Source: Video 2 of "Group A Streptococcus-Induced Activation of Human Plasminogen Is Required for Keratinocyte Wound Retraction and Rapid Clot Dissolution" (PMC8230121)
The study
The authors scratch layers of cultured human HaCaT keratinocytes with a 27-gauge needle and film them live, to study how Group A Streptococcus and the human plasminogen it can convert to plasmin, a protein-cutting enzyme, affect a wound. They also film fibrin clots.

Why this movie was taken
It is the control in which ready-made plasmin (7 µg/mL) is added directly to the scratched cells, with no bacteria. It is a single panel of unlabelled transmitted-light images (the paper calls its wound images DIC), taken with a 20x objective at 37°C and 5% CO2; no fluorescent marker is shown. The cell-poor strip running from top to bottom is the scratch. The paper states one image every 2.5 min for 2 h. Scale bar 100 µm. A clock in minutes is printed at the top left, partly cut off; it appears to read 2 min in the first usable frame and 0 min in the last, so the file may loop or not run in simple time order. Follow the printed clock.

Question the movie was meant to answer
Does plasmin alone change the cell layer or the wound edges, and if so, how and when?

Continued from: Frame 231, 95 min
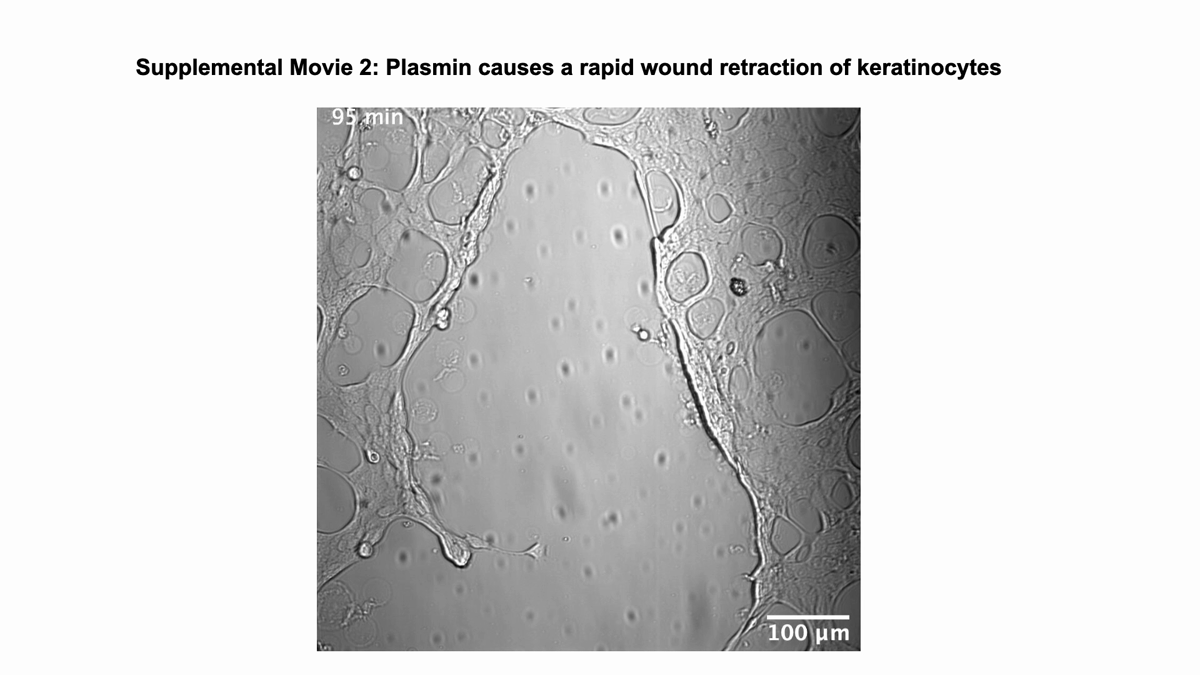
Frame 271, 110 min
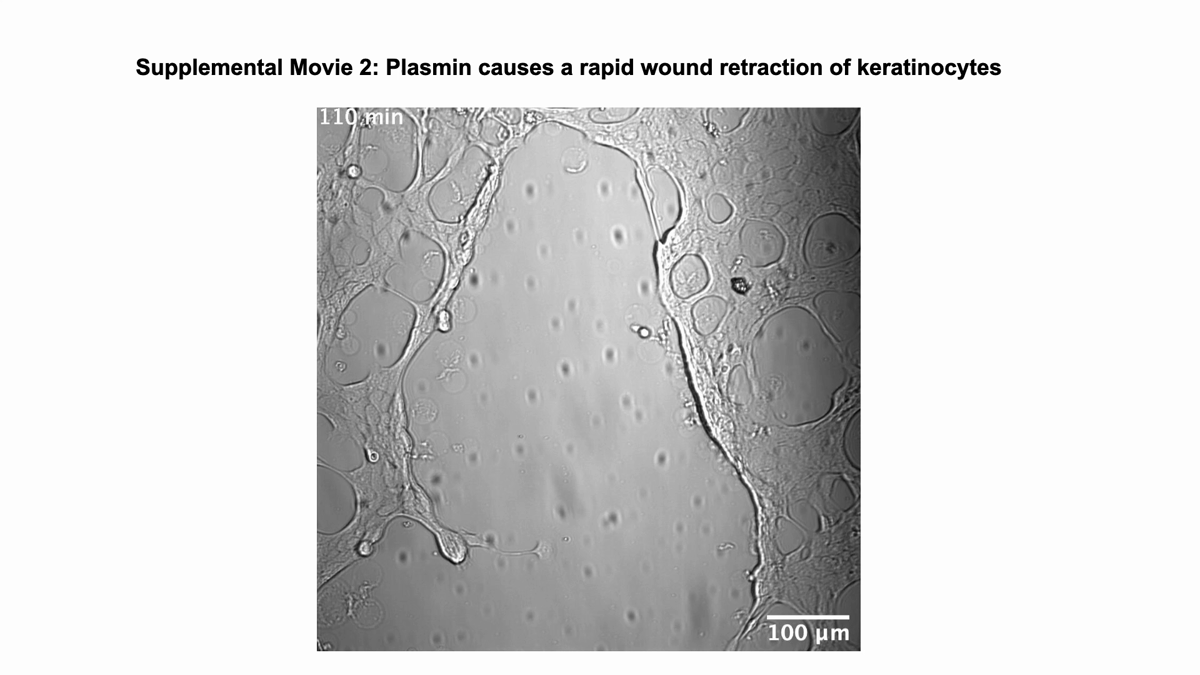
The keratinocyte sheet holds its balance, with mid-gap showing no measurable widening, while the remains of a dead or dying cell come loose. The granular disc in the arched space at the upper right stays within it until about 102 min, then crosses the line of the bridging strand and travels about 100 µm into the wound by 110 min. That is over 10 µm per minute, far too fast for keratinocyte crawling, so it is probably drifting passively in the medium after losing its last attachment. The strand remains intact, so the disc passed over or under it.

This disc is what became of the edge cell that rounded and turned granular by 20 min, so it is probably a swollen, dying cell body rather than a loose membrane fragment; others remain in place. Plasmin may have cut its residual anchor, though mechanical loosening could also release it. The long lower-left process still reaches its old anchor point, but its fan-shaped tip looks fainter at 110 min, perhaps thinning or shifting focus. No margin advances.

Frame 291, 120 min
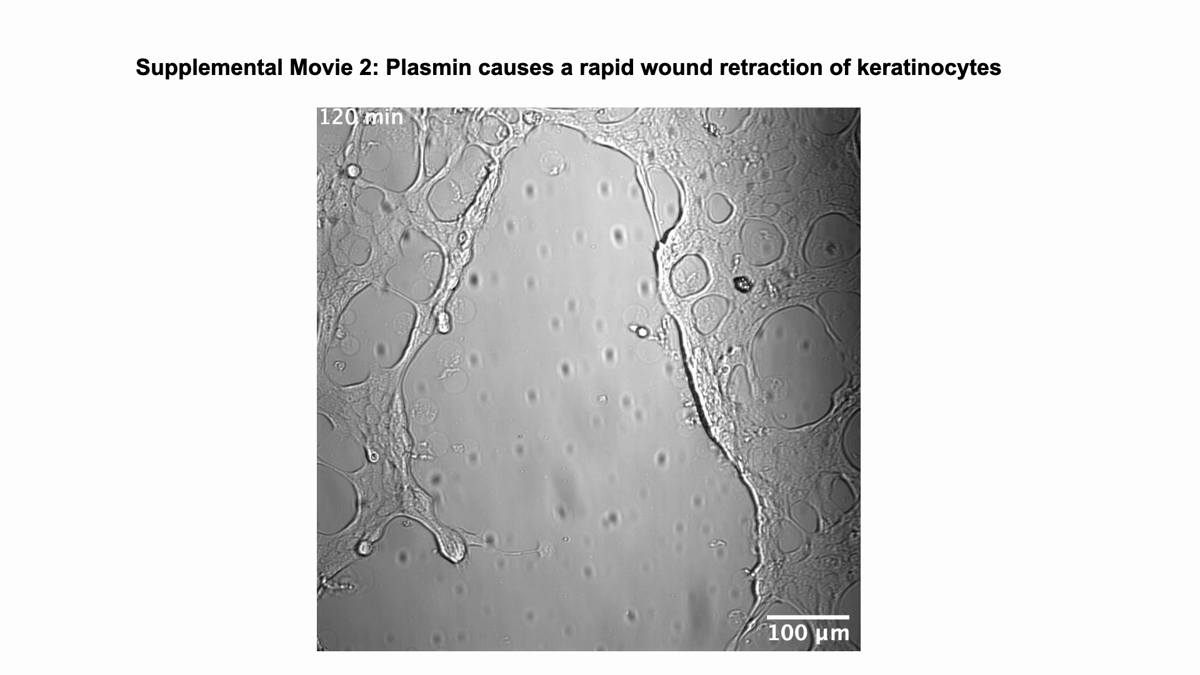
The keratinocyte sheet holds its balance to 120 min: neither wound margin moves measurably, and the cords stay intact. Only poorly anchored remnants are still coming away. The disc that left the arched space slows to about 2-3 µm per minute, while its internal texture turns, as a loose body would. Between 115 and 117 min, a granular remnant below the lower-left process shifts about 25-30 µm toward the edge of the view, and the pale disc beside it is no longer visible. A small fragment crosses the gap in a similar direction at over 10 µm per minute, which supports passive drift in the medium.

The long lower-left process has faded further, yet its thick base has not recoiled, so the thread probably carries little load, or it yielded slowly.

Overall, about two thirds of the mid-wound retraction came within 7 min of the start of imaging, then the layer crept to a plateau by about 95 min without visible closure. Companion scratches from this study without plasmin, given plasminogen alone or bacteria alone, show no comparable retraction over 2 h, which supports plasmin weakening matrix grip, or triggering contraction, while cell-cell junctions hold.

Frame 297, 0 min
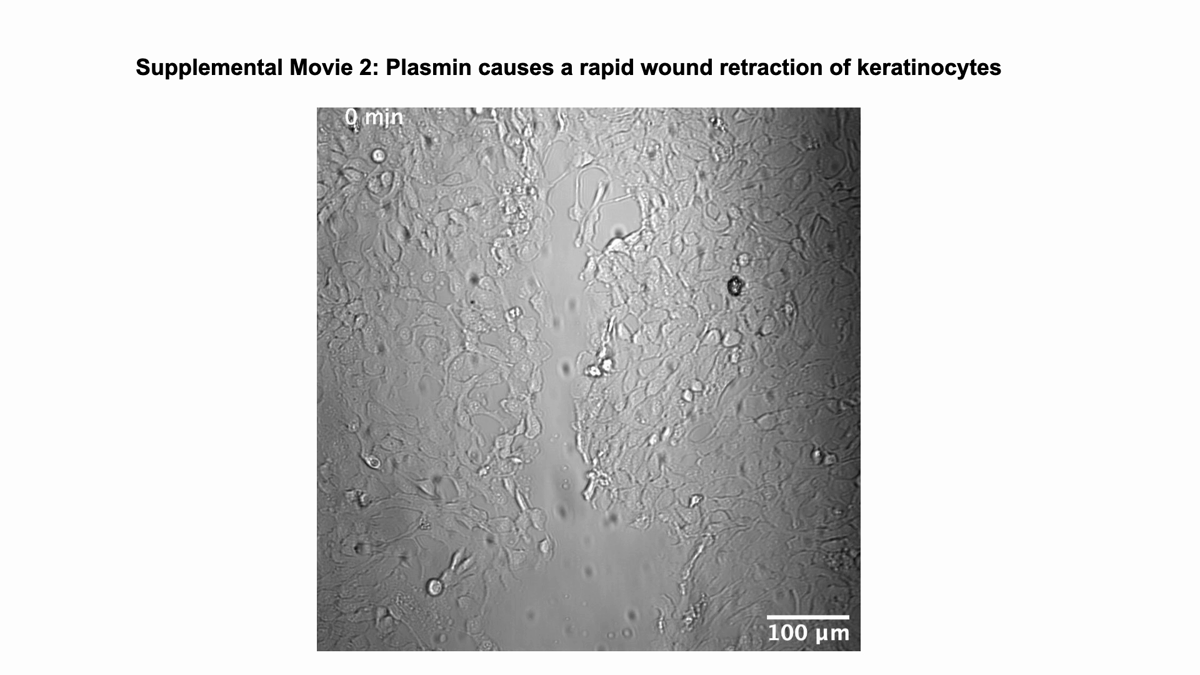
The return to 0 min is the movie restarting, not the wound closing: this is the same starting state shown at the beginning. The keratinocytes here are still spread and largely joined into a sheet with visible nuclei, and only about 45 µm separates the margins at mid-gap. Set against about 345 µm at 120 min, roughly two thirds of the total widening falls within 7 min, with no visible lag.

Bright, rounded cells form only scattered clusters along the margins, so the continuous rounded rows of the next few minutes come from retraction. Most large spaces seen at 120 min lie where cells are spread now. In one behind the left margin, the later granular disc lies near an ordinary-looking nucleus here, which supports the discs being remains of cells that were intact at the start. A dark body well behind the right margin shifts only about 10 µm between the two states. Rapid loss of matrix grip to plasmin fits, but the addition time is not shown.

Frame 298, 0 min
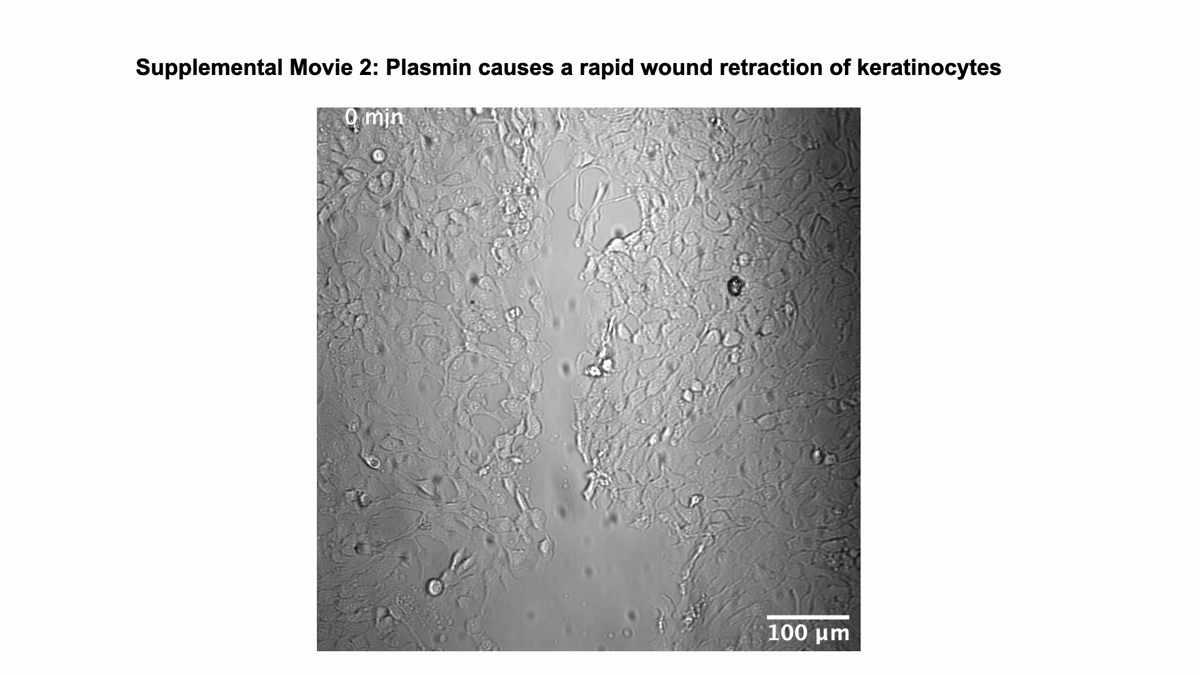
The keratinocyte sheet shows no change because this is the same 0 min image held on screen: even small bodies suspended in the gap keep their exact places, so no biological time has passed. The stillness says nothing about how stable the sheet was before it recoiled.

The starting state does show where the sheet was weak. Many edge cells, especially on the left, are flat with visible nuclei and thin borders, and that margin is the first to draw back. A few small spaces already separate cells behind the left margin, so some later openings probably grew from existing weak points. Plasmin-driven loss of grip fits best, since companion scratches given plasminogen or bacteria alone do not open comparably over 2 h. Those wounds already look wider and thick-edged at their first frame, however, so an earlier, needle-driven recoil in them would have been missed; the same scratch with the plasmin buffer only would settle this.

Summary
Keratinocytes hold tension across a sheet, balanced by integrin grip on matrix and transmitted through cell-cell junctions. When grip fails faster than junctions, the sheet should recoil and gather into cords, and it does so here. At 0 min the cells are mostly spread and the margins lie about 45 µm apart at mid-wound. The gap reaches about 115-130 µm at 2 min, 220 µm at 5 min and 250 µm at 7 min, far too fast for crawling. Edge cells shorten and bundle into tensed, largely continuous margins. By 5 min spaces also open inside the sheet, 200 µm behind the right margin in one case, and cells stranded in them blister.

From 20 to 62 min the gap creeps open at a nearly steady 1 µm per minute, reaching about 330 µm, as single anchorages yield, notably at the lower right. Meanwhile cells behind the margins draw into strands around widening rounded spaces. The creep halves by 80 min, nearly stops by 95 min at about 345 µm, and is not measurable by 110-120 min. No margin advances. The later 0 min frames are a restart, not closure.

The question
With plasmin present and no bacteria added, the layer changes strongly: both margins retract from the first interval, with about two thirds of the mid-wound widening by 7 min (0, 2, 5 and 7 min frames), then slow toward a plateau (12-120 min). The layer behind them also opens into a strand network (5, 32, 62 and 110 min). Bacteria are therefore not needed for this retraction.

That plasmin causes it is well supported by the companion movies: scratches with plasminogen alone, bacteria alone, or bacteria lacking streptokinase plus plasminogen show no comparable widening over 2 h, and the plasminogen wound, after a small early opening, narrows. Those wounds start wider, and no buffer-only scratch was checked. The images cannot separate matrix cutting from receptor-driven contraction. In glial cells, plasmin makes sheets retract and lift off with cell contacts kept, and a PAR1-activating peptide does the same, but retraction was reported at 30 min (PMC3568866), slower than here.

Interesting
1. Cells far behind the wound form strands around smooth, rounded spaces from 5 min, and two spaces merge at about 67 min. Grip may fail throughout the sheet, with tension shaping the holes. Similar spaces appear hours later in the companion movies with plasminogen plus bacteria and, at the end, with plasminogen alone. The pattern is clear, the cause moderately likely. Test unwounded layers with plasmin, with and without a myosin inhibitor or a plasmin inhibitor, and stain laminin, fibronectin and E-cadherin.

2. Some cells left in the spaces seem to die. One keeps a sharp nucleus until about 10 min while clear blisters swell around it; the nucleus then turns granular and the remnant reaches about 27 µm by 20 min. Another, from the right edge, becomes a granular disc and floats off after 102 min. Swelling and blistering resemble oncosis, but plasmin, tearing or the added solution could each be the cause. Membrane-integrity and DNA dyes during imaging, with a buffer-only control, would tell.

3. The steady creep between 20 and 62 min is not what simple elastic relaxation predicts. Ongoing matrix cutting or contraction could pace it; moderate confidence, from one wound. Adding a plasmin inhibitor at 20 min should stop the creep if the enzyme sets its rate, and a myosin inhibitor should stop it if contraction does.

